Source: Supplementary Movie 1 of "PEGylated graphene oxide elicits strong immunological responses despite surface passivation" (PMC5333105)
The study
The authors expose cultured mouse macrophages to nano-graphene oxide sheets about 200 nm wide, either bare (nGO) or coated with polyethylene glycol (nGO-PEG), and test how the cells respond, including cytokine secretion, membrane properties and cell movement.

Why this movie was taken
It is the untreated control, with no nGO-PEG added; a companion movie shows cells with nGO-PEG. The cells are most likely peritoneal macrophages from C57BL/6 mice; the paper also lists the mouse macrophage line J774A.1 and the caption does not say which was filmed. Live cells were recorded in bright field inside the incubator of an Ultraview microscope. There is no fluorescent marker; the image is greyscale, one panel. The clock at top right (hours:minutes:seconds) runs from 0 to about 52 min, with distinct images roughly 30 s apart, estimated from the frame count. Scale bar 4 µm, bottom right.

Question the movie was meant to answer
How much, if at all, do macrophages move and change position over about an hour without the nanosheets?

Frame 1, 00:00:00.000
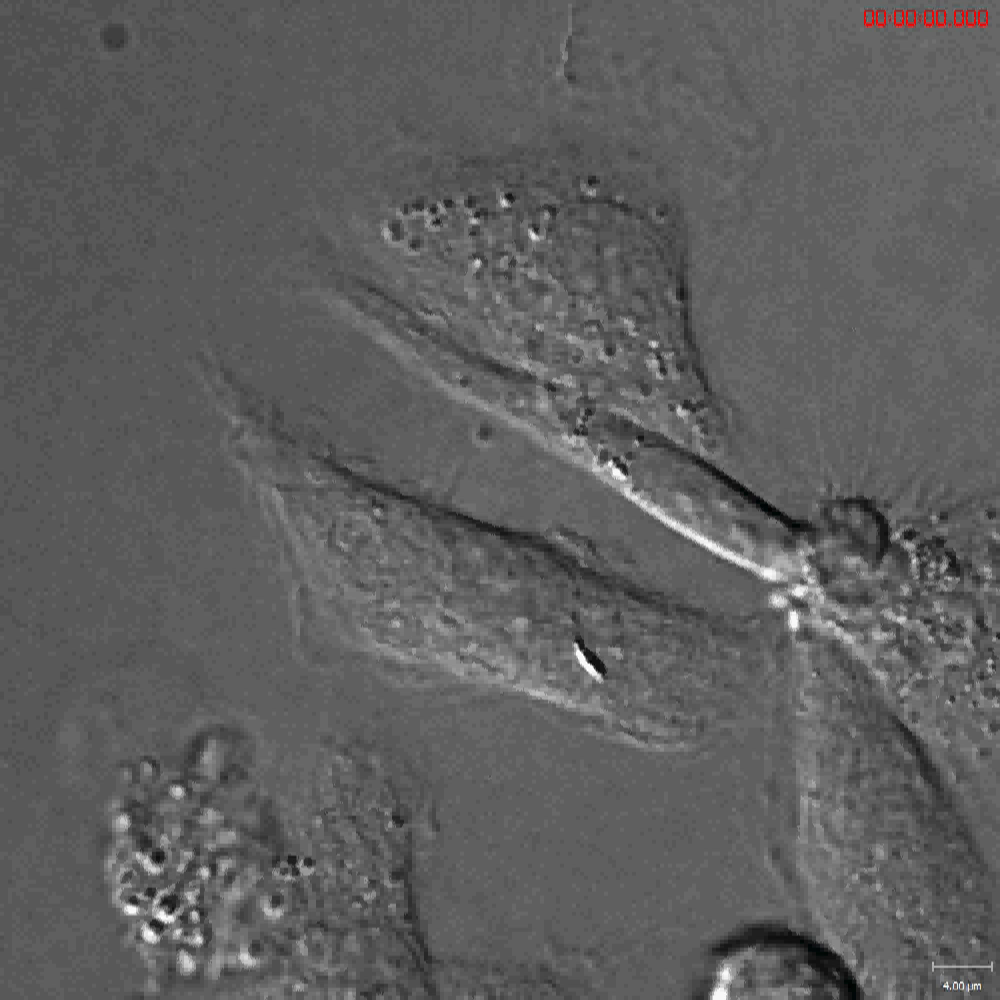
These are resting macrophages stuck to the dish, phagocytes that move by pushing out thin, actin-driven lamellae, gripping the substrate through integrins, and pulling up the rear with myosin contraction. In other work, even unstimulated macrophages ruffle, sample their surroundings and drift slowly. This untreated control asks how much of that happens without nanosheets, giving the baseline against which any nGO-PEG effect must be judged.

At the start the cells are mostly well spread and polarised. The central one is a flattened spindle roughly 35-40 µm long, tapering to a thin process at one end, with a faint thin margin along its flank that is probably lamella. Its neighbour above is a broad, fan-shaped cell full of vesicles, probably endosomes, lysosomes or lipid droplets, overlapped by or joined to a thicker, narrow, strongly refractile body that probably stands higher off the dish. That body meets other cells at a crowded contact point beside a small rounded protrusion, where fine hair-like fibres, either filopodia or retraction fibres, radiate outward. A round, highly refractile cell at the lower edge is probably loosely attached. The dense sliver in the central cell could be ingested material or a crystal, and may serve as an internal landmark. One frame shows polarity, not movement.

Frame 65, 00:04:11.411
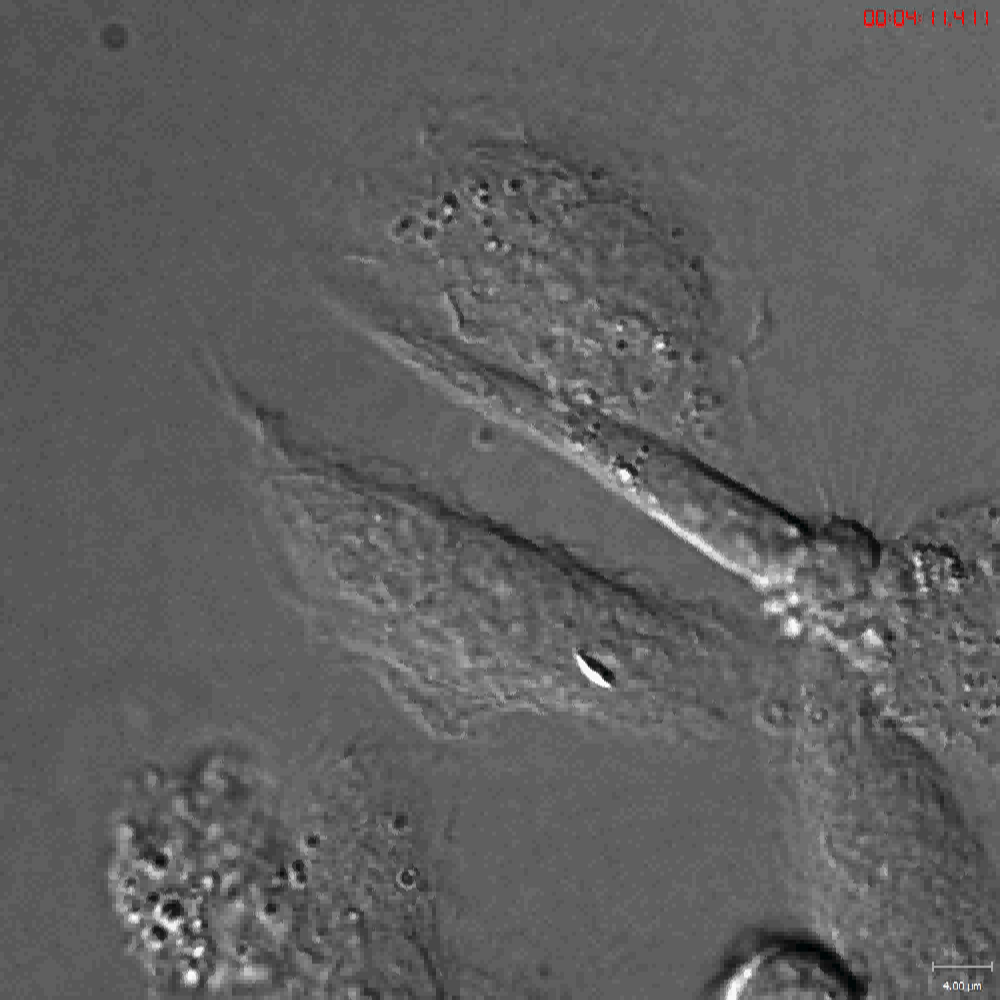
The untreated macrophages are remodelling their edges vigorously while their bodies barely travel. The fan-shaped cell has a thin lamella beyond its vesicle-rich body, where ruffles keep rising; late in the interval its leading folds fall back several micrometres toward the body. Such ruffles usually form when Arp2/3-driven actin lifts poorly anchored membrane and retrograde flow carries it inward. Meanwhile this cell's concave flank bulges outward and granules move into it, so cytoplasm is following the new spreading.

The central cell confirms its lamella: one corner of its lower flank withdraws as a ruffled lobe forms farther along, yet its tapered tip stays put and the dense sliver shifts only about half a micrometre.

At the crowded contact, the rounded protrusion flattens, and the lower cell's clear apex gives way to a blurred, overlapping margin, probably through retraction or thinning. Ring-like vesicles now visible there could be macropinosomes, though their formation is not resolved.

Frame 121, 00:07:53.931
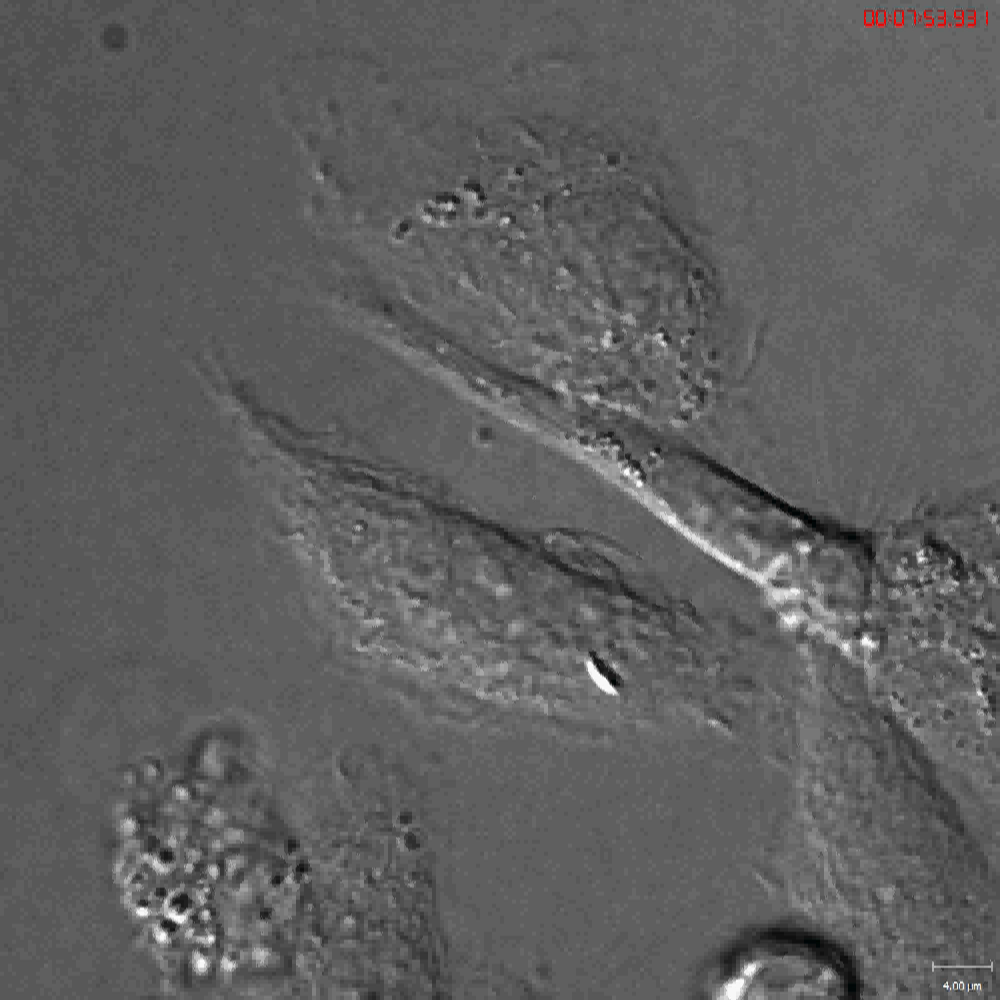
The untreated macrophages keep exploring without travelling. The fan-shaped cell advances mainly on its free side: ruffles rise about 7 µm beyond its granules and change within 30 s or so, revealing a lamella too thin to see easily. By the end, a new sheet reaches roughly 8-10 µm past the granules, which hardly move. Its concave flank has filled in, so spreading continues without net translocation, probably because adhesions hold the body while Arp2/3-driven actin cycles at the edge.

The central cell loses its lower lobe, then lifts a looped ruffle about 6 µm long from the opposite flank, suggesting that protrusion has no stable front; its tip stays anchored.

At the crowded contact, the dome persists for most of the interval, then becomes a corner with a straight border, probably through tension or tighter apposition. The lower cell's tapered apex is clear again within about 30 s, so its earlier loss was transient. The ring-like vesicles also vanish, leaving macropinocytosis unproven.

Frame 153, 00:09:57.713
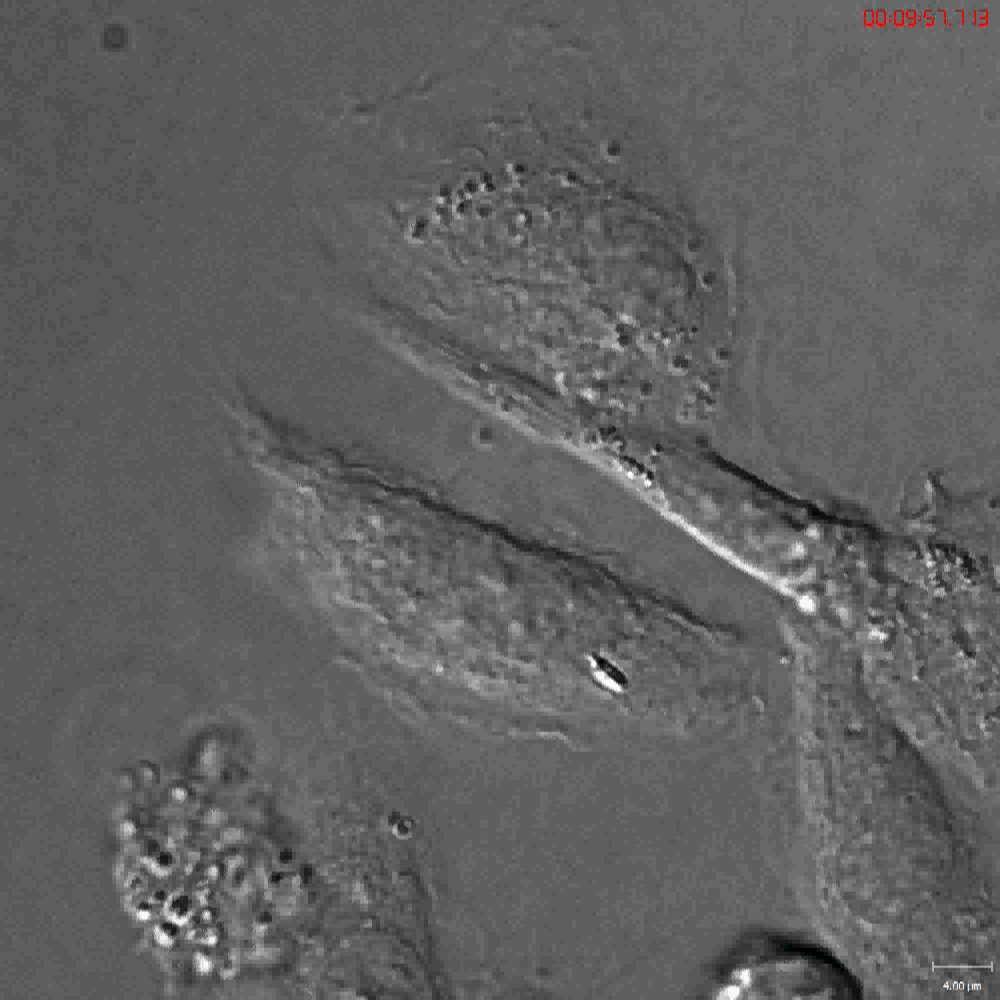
The untreated macrophages keep exchanging protrusions at their edges, and the central one now shows a hint of directional bias. Its looped ruffle settles back against the flank within about a minute. The thicker part of its tapered tip draws back 2-3 µm, leaving only faint strands, probably retraction fibres, while its opposite end edges toward the lower cell with a small ruffle. That pairing suits weak rear contraction with protrusion at the other end, but the dense sliver shifts less than about 0.5 µm, so the body has not followed. This qualifies the earlier view of the tip as firmly anchored.

The fan-shaped cell replaces its collapsing outer folds with new ones farther along the lamella; a ruffle along its outer flank stands for about a minute, then draws closer to the body.

At the crowded contact, the straight border dissolves after about 30-60 s and the hair-like fibres fade, so that apposition was transient too. The neighbour then raises a spiky ruffle nearby. Loss of the border suggests overlap or shape change, not proven fusion.

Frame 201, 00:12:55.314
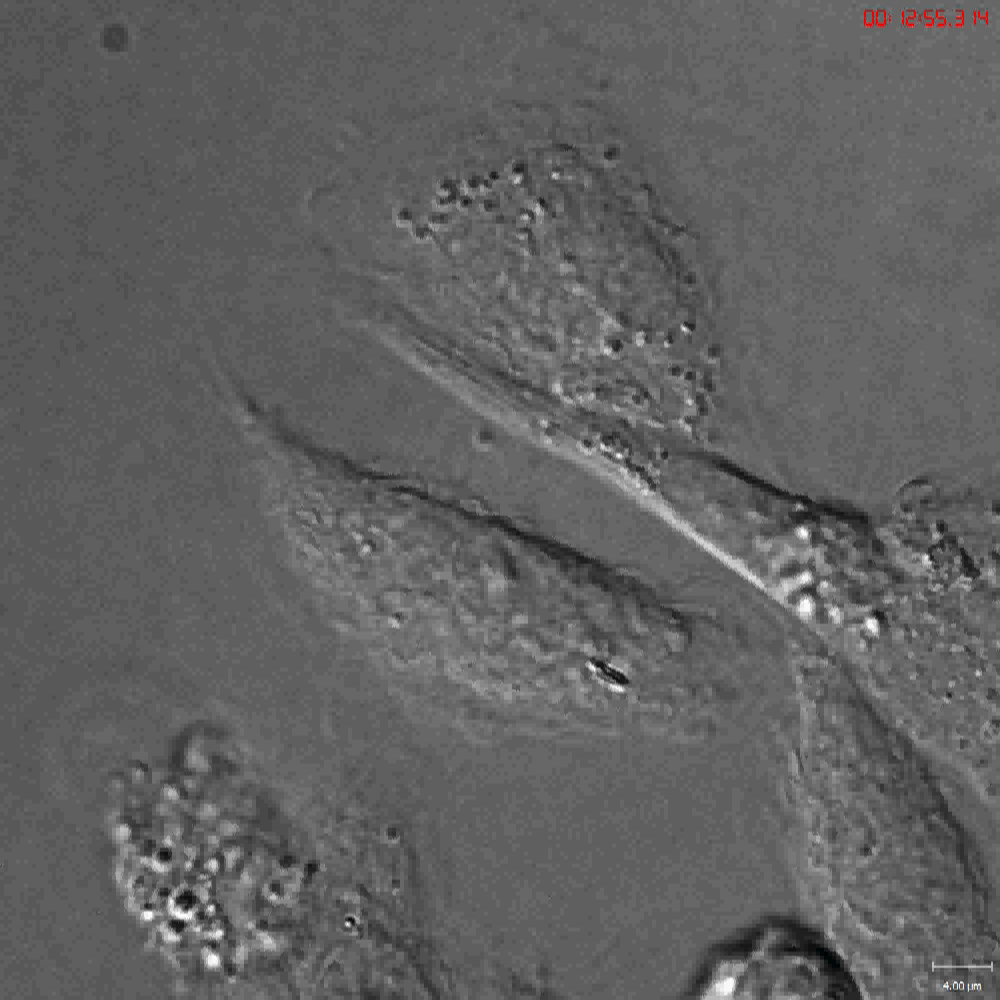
The untreated macrophages now withdraw and reshape more than they advance. The central cell narrows behind its tapered tip as the adjoining flank pulls in about 2 µm, sharpening the faint strands into a slender tail. At its opposite end the thick ridge shortens by roughly 3 µm to a blunt fold, leaving thin lamella and fine fibres beyond. This looks like contraction from both ends, so it weakens the directional bias I suggested earlier; the dense sliver stays put, and its late loss of brightness could be tilt or focus.

The fan-shaped cell loses its outermost folds and the ruffle along its outer flank, while a small loop rises on its lamella near the narrow body's tip. Protrusion has again changed site without moving the cell.

In the vesicle-rich cell, granules near the thin flank separate, and one runs about 7 µm deeper in roughly a minute (about 0.1 µm/s), then steps back about 2 µm. That speed and reversal suit motor-driven transport, probably along microtubules, though in other macrophages small phagosomes also move both ways on actin (PMC5719076).

At the contact, the lower cell's apex tapers clearly again, and the neighbour replaces its spiky ruffle with a rounded one.

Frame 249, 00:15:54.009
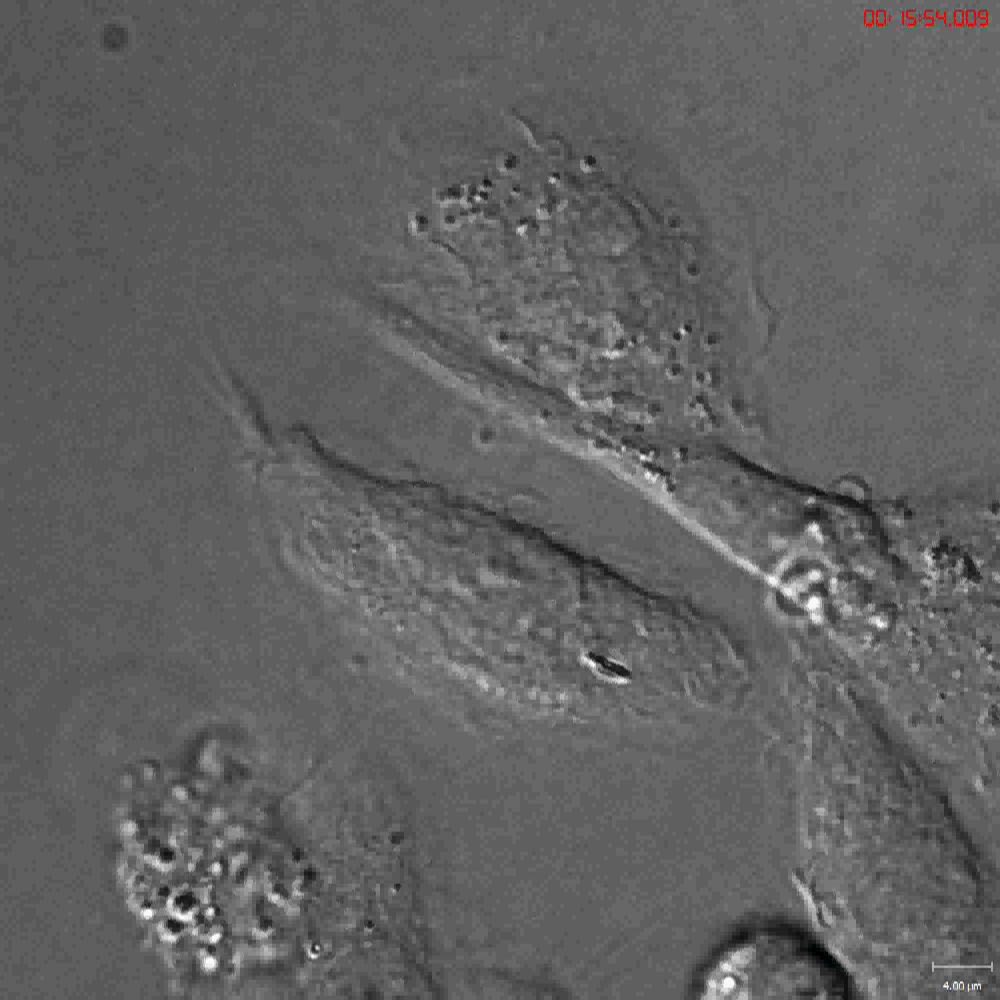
The central macrophage shifts its outline toward one end again, this time more clearly. The thick part of its tapered end draws back about 3-4 µm to a blunt shoulder, leaving straight strands that are probably retraction fibres still gripping the dish. Its opposite end first frays into fine ruffles over the first minute, then fills out into a smooth lobe reaching about 4 µm closer to the lower cell. Rear contraction with cytoplasm flowing forward would explain both, so my reading of contraction from both ends holds only for the previous interval. The dense sliver still barely moves, so this is redistribution, not yet translocation.

At the crowded contact, a thin curved sheet rises from the narrow body after about 90 s, then curls against its refractile granules, leaving a ring-like outline about 4 µm across. It resembles a macropinocytic cup, but closure and uptake are not shown.

The fan-shaped cell raises and loses a wavy fold over its body, then forms a 6-7 µm ruffle along its outer flank.

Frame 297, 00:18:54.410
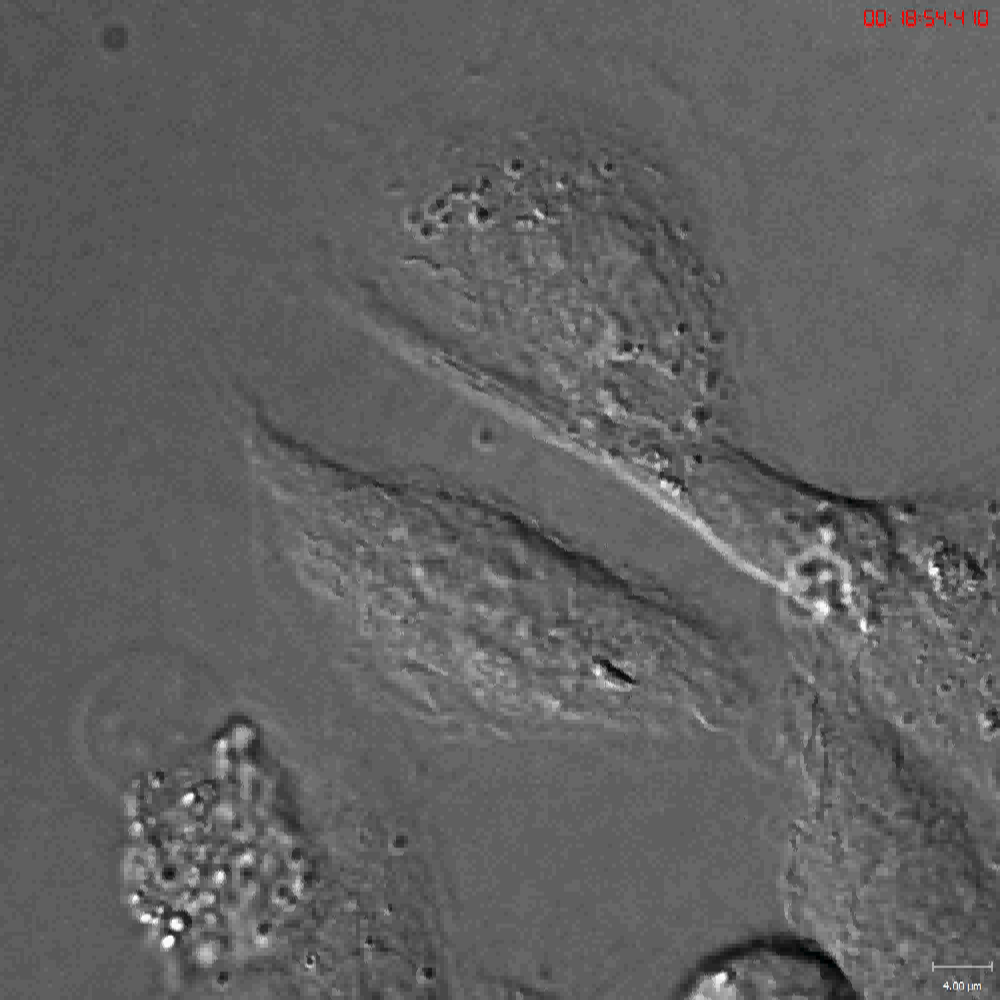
The central macrophage reverses much of its previous redistribution. Cytoplasm refills the blunt shoulder within about 90 s, so its body again tapers smoothly into the strands still gripping the dish, probably as contraction there relaxes. At its opposite end, the smooth lobe thins and breaks into small ruffles, while the lower flank spreads a sheet that then folds into short ridges. I therefore read the last interval's apparent forward shift as a reversible shape fluctuation; the dense sliver moves only about 0.5 µm.

The lower cell's side facing it changes from a smooth flank with one spiky ruffle to a broadly ruffled margin, suggesting local protrusion without a committed advance. The fan-shaped cell's outer-flank ruffle collapses toward its granules, consistent with inward actin flow.

At the contact, the ring-like outline persists for most of the interval, then becomes irregular; uptake remains unproven. The vesicle-rich cell's knob was already present, but in the last 30 s its vesicles rearrange and sharpen together while neighbouring cells keep their sharpness. Its thick part therefore probably dropped or tipped, rather than the microscope refocusing.

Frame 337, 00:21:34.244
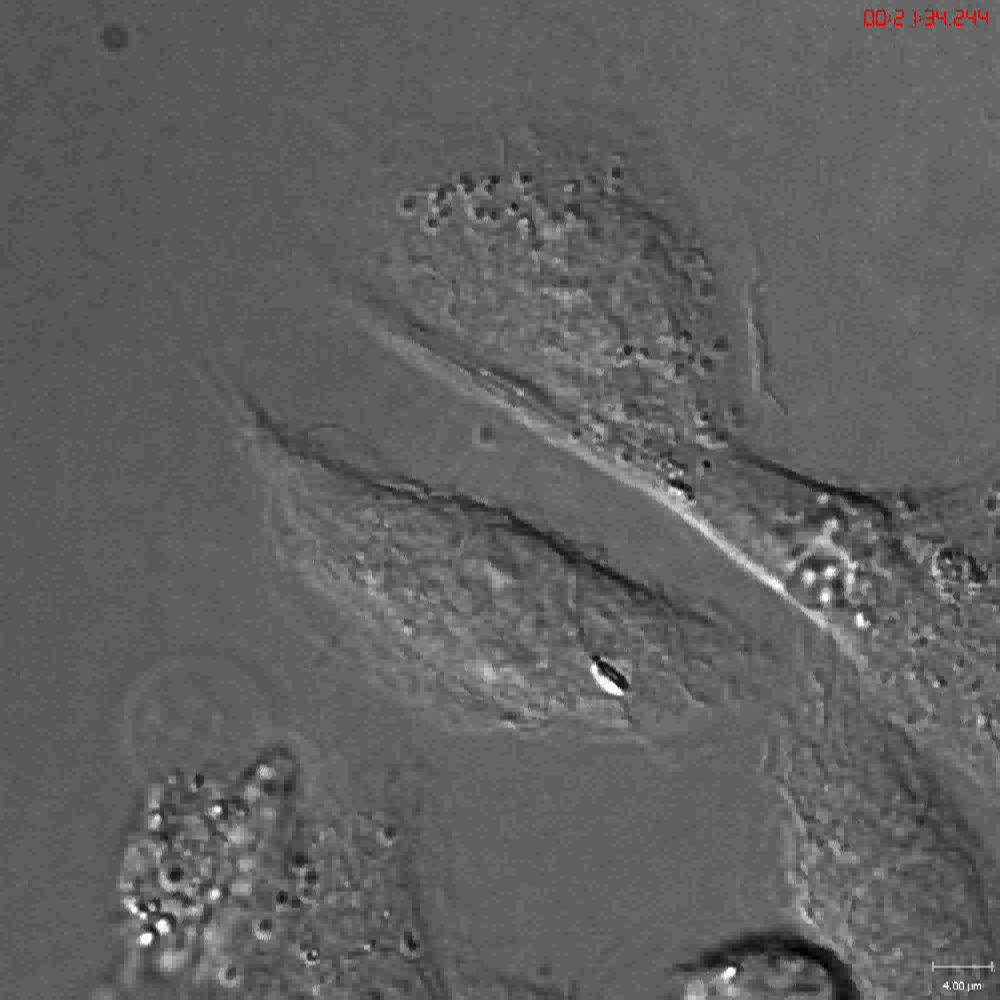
The untreated macrophages keep moving protrusion from site to site, and the vesicle-rich cell now joins in. Over the last 90 s or so its knob lowers and leans about 3 µm toward its thin flank, while its crowded vesicles keep nearly the same footprint. This is probably cortical tension reshaping the cell's thick part rather than crawling.

The lower cell throws up curved ruffles at its apex near 20 min; within about 30 s the clearest loop lies farther down its flank, and it then subsides, as expected for a short actin burst. The fan-shaped cell replaces its lost outer-flank ruffle with a fold 8-9 µm long, which appears within about 30 s and still stands.

The central cell raises a small loop beside its tapered end. Its dense sliver brightens and thin lines appear at both ends, perhaps folds in membrane strained around a tilting object, yet it moves under 0.5 µm.

At the contact, the ring-like outline stays around the bright granules, though its shape turns more angular, and a straight border re-forms beside it. A structure that outlasts several ruffle cycles is less like a passing ruffle, but uptake remains unproven.

